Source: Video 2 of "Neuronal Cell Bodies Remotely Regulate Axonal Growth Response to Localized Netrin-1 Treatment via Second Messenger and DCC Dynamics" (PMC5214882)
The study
The authors grow embryonic day 14 mouse cortical neurons in two-compartment microfluidic devices, in which axons pass through microchannels into a separate axonal compartment. They apply the guidance cue Netrin-1 to axons, cell bodies or both, and study axon growth, the receptor DCC, calcium and cyclic nucleotides.

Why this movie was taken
It is part of the calcium measurements. Neurons at 5-6 days in vitro are loaded with the dye Fluo-4 AM (brighter when calcium rises), shown in pseudocolour. Left panel, labelled Control: vehicle should be what was added to the axonal compartment. Right panel, labelled Axonal Netrin-1: 1.0 µg/ml Netrin-1 added there. The matching figure shows cell bodies in the somatic compartment, near the microchannels; the movie has no caption, so this match is inferred. Images were taken every 10 s; the printed clock runs from -880 to 1080 s, with addition at 0 s in the figure. The scale bar's length is not stated for the movie (20 µm in the figure).

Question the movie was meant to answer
Does calcium activity in cell bodies differ before and after treatment of the axonal compartment, and between vehicle and Netrin-1?

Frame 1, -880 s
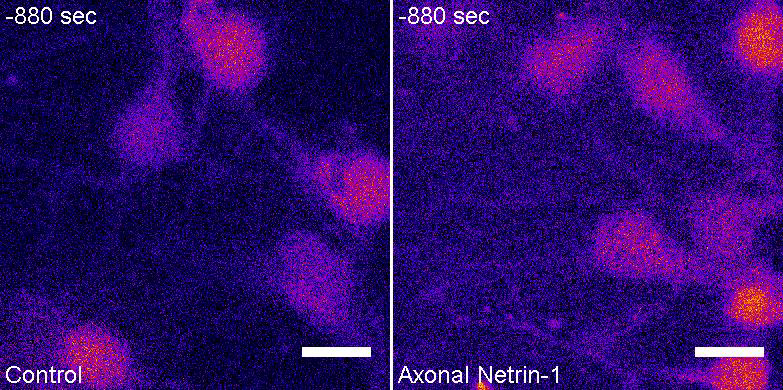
These embryonic mouse cortical neurons, 5-6 days in culture, have rounded or tapering cell bodies that give off processes, some faintly visible between neighbours. If this is the somatic compartment, as inferred, some of their axons probably run through microchannels into the separate compartment to be treated. Neurons generally keep resting cytosolic calcium near 100 nM by pumping it out of the cell and into the endoplasmic reticulum; spikes and synaptic input open calcium channels, and stores can release more, giving brief rises that Fluo-4 reports.

The experiment asks whether Netrin-1 met only by distal axons, probably through DCC, changes calcium in the distant cell body. A signal could travel back as action potentials within milliseconds, as a slower regenerative calcium wave, or by motor-driven transport, which would take minutes or longer over such distances.

At -880 s neither culture has been treated, so this is baseline. Most somata in both panels show low to moderate Fluo-4 signal, while a few in the Netrin-1 panel are already brighter. Those cells may have higher calcium, but Fluo-4 is not ratiometric, so dye loading, cell thickness or focus could explain it equally well. One frame cannot show whether any cell is firing; each neuron must serve as its own reference over time.

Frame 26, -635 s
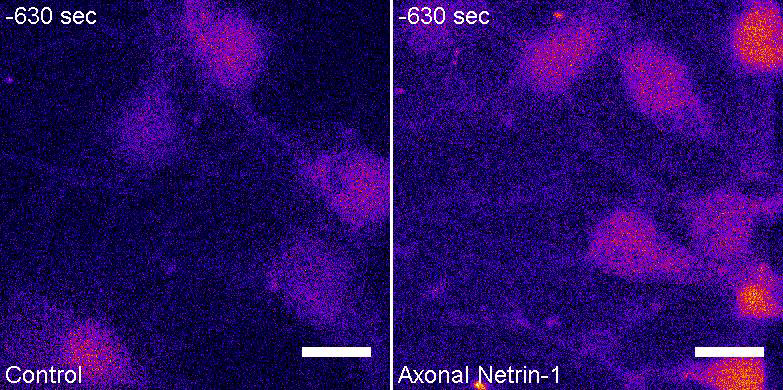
Before any treatment, the neurons in the Netrin-1 culture show one shared fluctuation. Fluo-4 dims slightly by -840 s, brightens in nearly all somata by -800 s, then sinks back over nearly three minutes, close to its starting level. Spontaneous, synapse-driven bursts can raise calcium across young cortical networks, but such transients usually decay within seconds, as pumps and exchangers clear the calcium. This slow, uniform decline fits that poorly. As the somata brighten and sharpen, beads on nearby thin processes blur, so a focus shift probably explains much of the change, though a modest shared calcium rise cannot be excluded.

The control neurons dim gradually and together, bright and faint ones alike, with no isolated flare; only the soma at the lower field edge fades less. Bleaching, dye loss or focus drift could do this without calcium falling. No single neuron in either culture clearly fires apart from its neighbours in this interval, so baseline activity looks low, although spikes between the sampled moments could be missed. Later changes must exceed this shared drift to count as a response.

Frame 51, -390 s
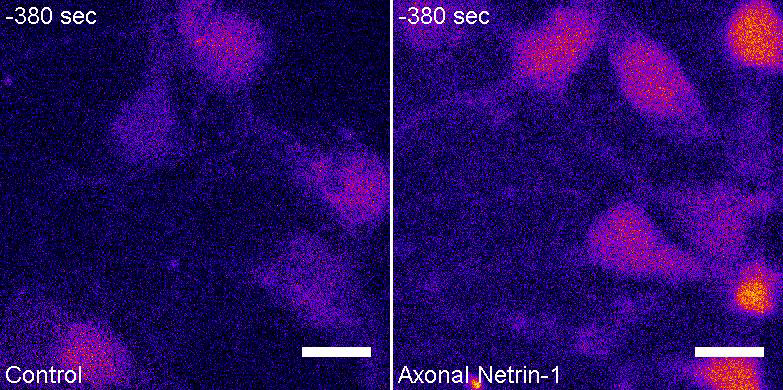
One neuron in the still untreated Netrin-1 culture fires a clear calcium transient: at -390 s on the printed clock, the bright rounded soma at the field edge nearest the elongated neuron flares in a single sample and is back near its earlier level by -380 s. Its neighbours do not flare with it and processes do not refocus, so a brief burst of action potentials in that one cell, with calcium pumped out within seconds, fits best. In other dissociated cortical cultures, neurons begin to make such spontaneous, irregular transients after a few days in vitro (PMC4877528).

The other neurons show no event of that size. The rounded upper neuron flickers unevenly from sample to sample between about -590 and -480 s, perhaps from small transients or slight focus jitter. It, the elongated neuron and the compact cell end modestly brighter, while the broad soma fluctuates without a lasting change. The control somata end near where they began, so their earlier dimming has largely levelled off. Slow brightening in the compact cell could reflect poor calcium clearance or focus drift; intensity alone cannot decide. None of this can be a response to Netrin-1.

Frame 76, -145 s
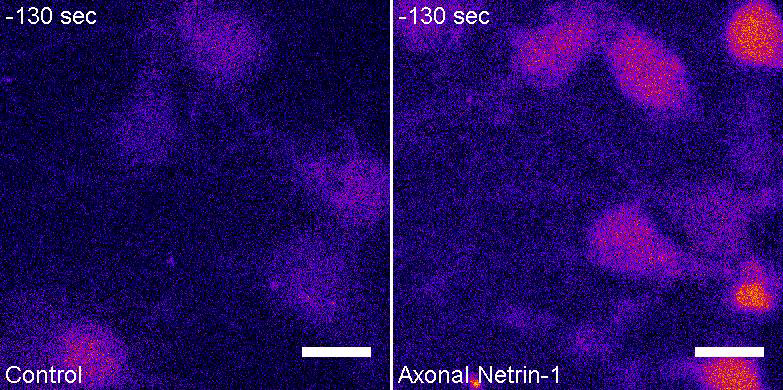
Both cultures are still untreated, and no neuron shows a clear calcium transient. The control somata hold steady until -210 s on the printed clock, then all dim by roughly a fifth to a quarter in a single sample, at -200 s, and stay dim, sinking a little further by -130 s. A fall in resting calcium could do this if the neurons shared a tonic drive, such as background synaptic input, that suddenly stopped. However, no preceding activity is visible, and the soma outlines soften at the same step while a small punctum between the cells sharpens. A focus step is therefore more likely, and the abruptness argues against bleaching alone.

In the Netrin-1 culture, the elongated upper neuron stays bright but its tapering end fades, while its rounder neighbour dims gradually. The small compact cell narrows and, after about -330 s, loses the signal it had gained. This weakens the earlier idea that the compact cell was steadily accumulating calcium; the focal plane probably now crosses these cells at a different height. The control neurons will thus enter treatment from a recently lowered baseline, so a later return to their former signal need not mean a calcium response.

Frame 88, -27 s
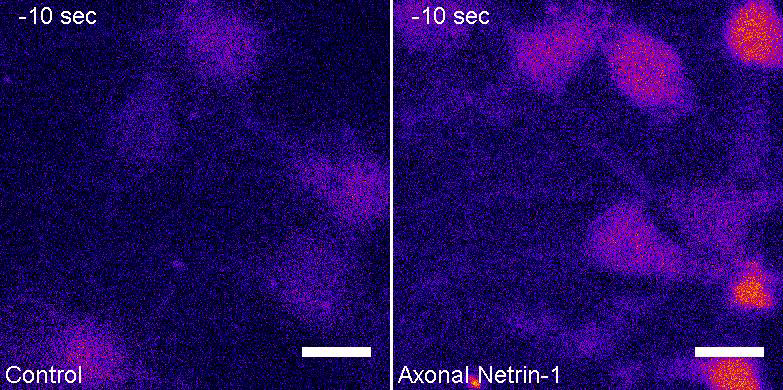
Both cultures stay at a quiet baseline right up to treatment: between -130 and -10 s on the printed clock, no soma shows a Fluo-4 rise that stands out from the flicker between frames. The control neurons remain at the lower signal they dropped to at -200 s, sinking slightly further. A brief pause in synaptic drive might have reversed by now, so this persistence fits a lasting focus step better, though a sustained drop in resting calcium is not excluded.

In the Netrin-1 culture, the brighter somata hold their rank while a thin process emerges faintly above the middle tapering neuron by -10 s. No soma brightens with it, so it probably came into focus rather than carrying a calcium signal.

Mostly quiet cells make a useful reference: only one isolated transient preceded treatment, so a strong rise should stand out. A real response should brighten somata without the sharpening or reshaping that accompanied earlier drift.

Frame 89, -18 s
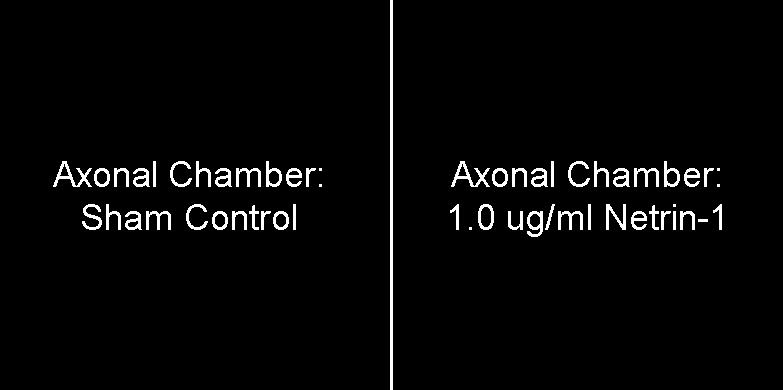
Treatment now begins, but a title card hides the neurons, so their calcium cannot be judged here. The card confirms that axons in one culture are meant to meet 1.0 µg/ml Netrin-1 while axons in the other receive a sham addition. It does not say which compartment is imaged, so the somatic location remains inferred.

The sham matters biologically because adding fluid can itself stretch axons, disturb local ions or shift focus. A rise in both cultures would point to handling, whereas one confined to the Netrin-1 neurons would favour the cue, though these are different cells with different baselines.

In other neurons, Netrin-1 binding to DCC can open calcium channels and release stored calcium in growth cones within minutes. Whether such a local signal reaches the soma is the open question. If Netrin-1 stays in the axonal chamber, it must first diffuse to axons there, so any delay would include both delivery and signalling.

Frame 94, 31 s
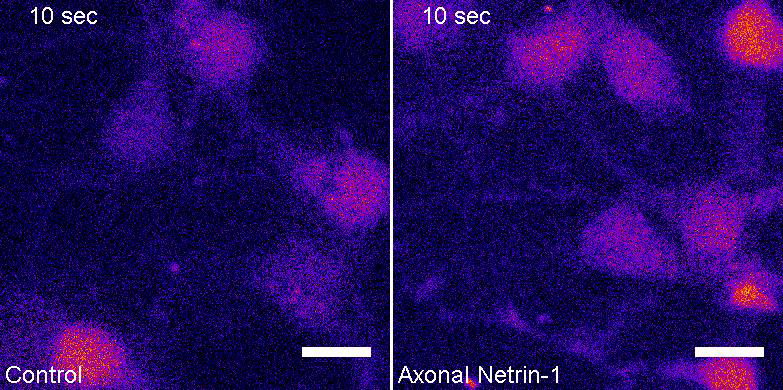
The control neurons have all brightened across the sham addition: at 10 s on the printed clock every soma exceeds its -10 s level, and the one at the lower field edge shines nearly twice as bright. Fluid handling can raise calcium by stretching membranes or shifting local ions, so a shared handling response is possible. Yet the soma outlines also become crisper, reversing the focus step at -200 s, so refocusing probably explains much of it; the extra rise in the lower-edge cell is the best candidate for calcium.

In the Netrin-1 culture the change is mixed. The broad soma beside the compact cell brightens clearly and the rounded upper neuron slightly, while the elongated and middle neurons dim and beads on nearby processes sharpen. Focus has therefore moved here too, although the broad soma could already be carrying a calcium rise. The title card hides the moment of addition, so its onset is unseen.

Attributing this to Netrin-1 would be premature. The protein is roughly 70 kDa and, without mixing, would need about a minute to diffuse even 100 µm, before any DCC signalling or relay to the soma. Vehicle-treated cells change as well.

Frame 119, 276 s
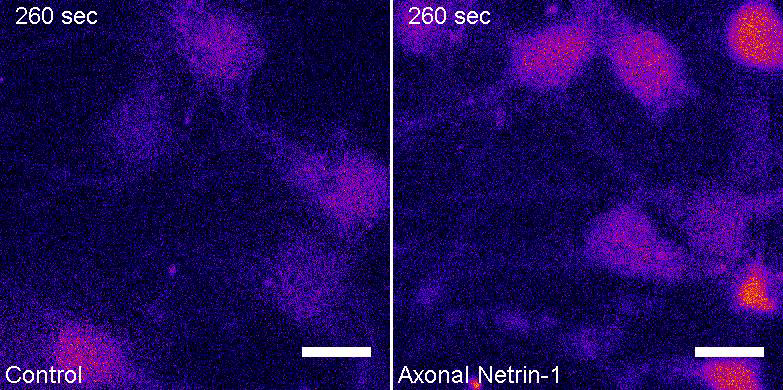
Neurons in the Netrin-1 culture now produce repeated, coordinated calcium transients. The broad soma beside the compact cell dims by 40 s on the printed clock, then flares at 50 s together with the bright edge soma. At 100-110 s both flare again with the rounded upper neuron, and all three rise once more near 160 s. Each rise is brief, and beads on nearby processes stay similarly sharp, so focus explains them poorly; synapse-driven bursts through a connected group fit better. The elongated neuron instead climbs slowly from about 80 s, peaks at 110-140 s, and partly falls back, which could be calcium summing over bursts or a separate slow entry.

The delay to the coordinated events would suit diffusion of Netrin-1 followed by DCC signalling and spikes relayed from axons. But the control culture also fires: its lower-edge soma flares strongly in one sample at 40 s, and the soma near the opposite edge rises more weakly at 30 s. Handling could thus excite both cultures.

By 260 s the control neurons have drifted down, the broad Netrin-1 soma is clearly dimmer, the rounded neuron is back near its 10 s level and only the elongated one remains somewhat above. The activity is transient, and its repetition is seen only with Netrin-1.

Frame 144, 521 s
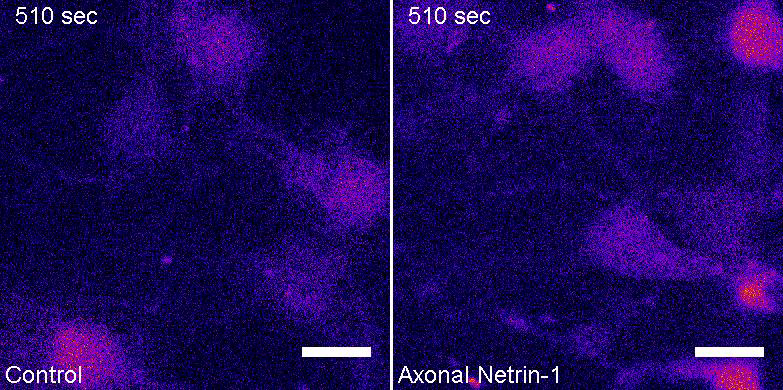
The Netrin-1 neurons fall quiet and lose Fluo-4 signal over these four minutes, so the coordinated activity after treatment is not sustained. Apart from a small joint blip in the broad and bright edge somata near 300-310 s on the printed clock, no transient stands out between 260 and 510 s. The control somata stay nearly level, with no flare.

If bursts had left calcium raised, pumps returning it to the endoplasmic reticulum and out of the cell could explain part of the decline, perhaps as DCC signalling adapted to Netrin-1 still in the axonal chamber. However, the compact and middle cells, which had responded little, fade by a similar fraction, so a recovering response does not explain the whole pattern. The upper neurons' lower ends shrink and blur, while the middle neuron's tapering process becomes traceable toward the compact cell. Focus drift is therefore probably a large part of the fall, with bleaching a possible contributor. This weakens the case for a lasting somatic calcium increase, though brief spikes between samples remain possible.

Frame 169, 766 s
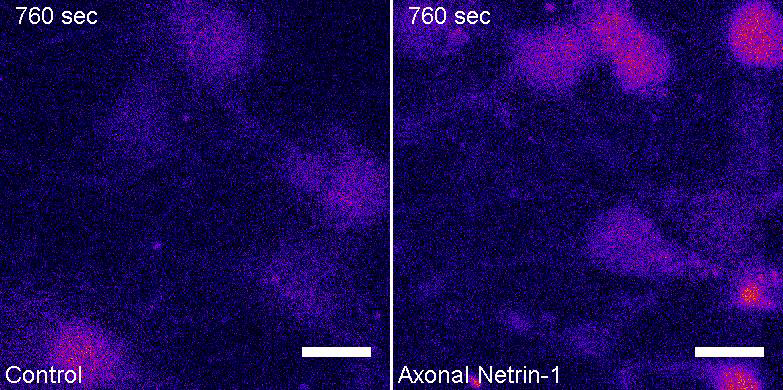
The two upper neurons in the Netrin-1 culture regain some Fluo-4 signal, the elongated one first, by 550-590 s on the printed clock, while the control somata fade, mostly after 640 s. Bleaching cannot reverse, so it does not explain the upper cells' earlier dip. A slow second rise could mean sustained calcium entry or store release after DCC signalling in the axons, with uptake and extrusion lagging behind.

Focus is a strong rival. At 610 s both upper neurons, the compact cell and the bright edge soma jump together for one sample, resembling a network burst. But the beaded processes vanish at that moment, other structures appear and the compact cell becomes rounder, all reversing by 620 s, so the focal plane most likely jumped and returned.

The slower rise is selective: afterwards the middle tapering neuron changes little, the compact cell narrows, and the broad soma ends faint, having joined no further burst. The elongated neuron's outline also sharpens by 760 s. Differences in Netrin-1 exposure could also produce selectivity, since only some of these neurons may have axons in the treated compartment, but the movie does not show which do.

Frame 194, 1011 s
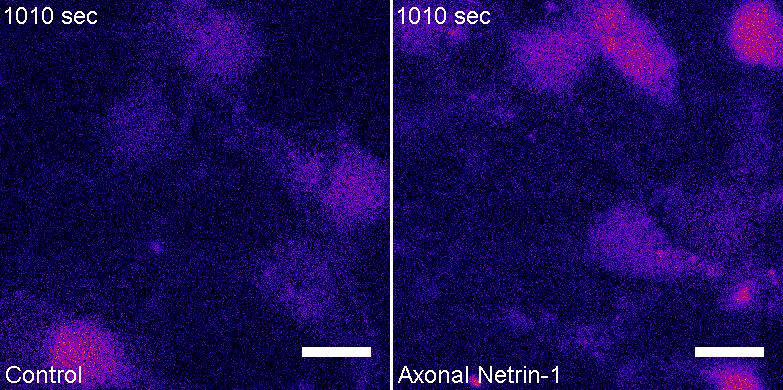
The second rise in the Netrin-1 culture stops being shared. The elongated upper neuron keeps its regained Fluo-4 signal through 1010 s on the printed clock, while its rounder neighbour sinks to a low at 860-870 s and then recovers most of the loss by 960-1000 s. Sustained calcium entry after axonal DCC signalling could persist in one neuron and wane and return in another. However, the elongated neuron's lower end also extends into a taper as the compact cell shrinks and dims, so the focal plane is probably still crossing these cells at changing heights. No brief transient interrupts these slow changes, unlike the first minutes after treatment.

The middle neuron's soma holds steady while small bright spots become clearer along its process. These may be organelles that trapped the AM dye, or varicosities coming into focus; they do not travel as a calcium wave toward the soma would.

Among the control somata, the one at the lower field edge and the one near the opposite edge partly recover by 1010 s, so bleaching alone cannot explain their earlier fading; the fainter ones stay low. With vehicle-treated cells also drifting up and down, a weak, slow Netrin-1 response remains possible but unproven here.

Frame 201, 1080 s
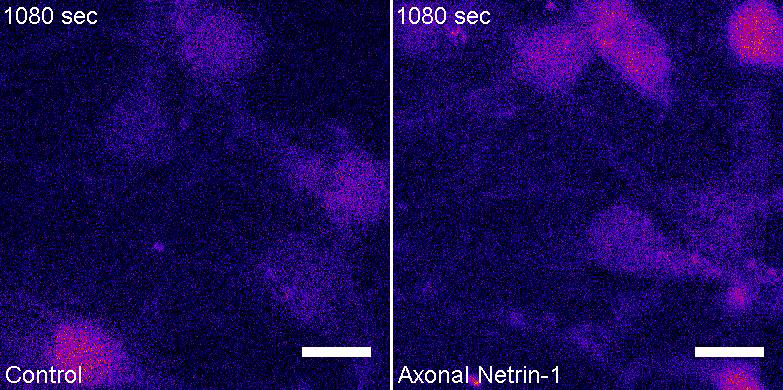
The neurons finish quietly: 18 minutes after treatment, no soma in either culture shows a new Fluo-4 transient. In the Netrin-1 culture the elongated upper neuron dims slightly but stays brighter than its rounder neighbour, while the control somata change no more than the flicker between frames. The compact cell loses its bright core by 1080 s, as the spots along the middle neuron's process soften without travelling. Calcium could fall locally, but the joint blurring favours another small focus change, and it fits spots that are fixed in place, such as varicosities or dye-filled organelles.

Overall, the movie shows no lasting somatic calcium increase after axonal Netrin-1. It does show brief coordinated transients in several Netrin-1 neurons during the first three minutes, which have no repeated counterpart in the control culture, though one control cell also fired once. That pattern suggests raised activity after Netrin-1 without proving it. DCC could also signal within the axons, or reach the soma through cyclic nucleotides or transported proteins, which Fluo-4 would not report. Spikes shorter than the 10 s sampling could be missed.

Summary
Neurons normally hold resting cytosolic calcium low with pumps and stores; channel opening or store release raises it, which Fluo-4 reports. The experiment tests whether Netrin-1 on distal axons, probably acting through DCC, changes calcium in the cell bodies. During baseline (-880 to -10 s), one edge soma in the Netrin-1 culture fired a single clear transient at -390 s; no control soma did. A shared fluctuation in the Netrin-1 culture near -800 s and an abrupt joint dimming of the control neurons at -200 s were probably largely focus shifts. At 10 s all control somata and the broad Netrin-1 soma were brighter than before the addition, through refocusing, handling or both. One control soma then flared at 40 s. In the Netrin-1 culture, the broad and bright edge somata flared together at 50 s, and again with the rounded upper neuron at 100-110 and 160 s, while the elongated neuron rose slowly to a peak at 110-140 s. By 510 s these neurons had quietened and dimmed. A joint jump at 610 s was a focus change. Slow drift continued in both cultures to 1080 s without further clear transients.

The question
Partly answered. Activity does differ before and after treatment: the Netrin-1 culture goes from one isolated transient in nearly 15 minutes to three coordinated ones within three minutes, and the control culture from none to one strong flare at 40 s. Repetition and coordination are seen only with Netrin-1, which supports, but does not prove, a signal from axons to somata. No sustained, culture-wide rise follows. Handling may contribute, because the control cell and the broad Netrin-1 soma changed within the first minute, when little Netrin-1 may have reached the axons. With one field and few cells per condition, a title card over the addition, 10 s sampling and unstable focus, the effect's size and cause stay uncertain, and signals that bypass calcium are not tested.

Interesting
First, three Netrin-1 neurons flare together about every 50-60 s, then stop. Axonal Netrin-1 may briefly raise excitability and trigger synaptic bursts, or fluid handling may do so. Confidence that these are calcium events is fairly high, because nearby processes stay in focus; confidence in the cause is low. Repeated sham and Netrin-1 additions at 10 Hz imaging, with tetrodotoxin, synaptic blockers or DCC-blocking antibody, would separate these.

Second, the elongated neuron climbs slowly instead of flaring. Perhaps only some neurons extend axons into the treated chamber, or differ in DCC. Confidence is low because this cell also shifts and changes shape. Retrograde tracer from that chamber and DCC staining would test it.

Third, the compact Netrin-1 cell starts very bright, looks notched at 510 s and is small and dim by 1080 s. It could be a stressed cell losing calcium control or leaking dye, or simply be leaving focus. Confidence in injury is low. Z-stacks with a ratiometric calcium dye and a membrane-integrity dye would test this.

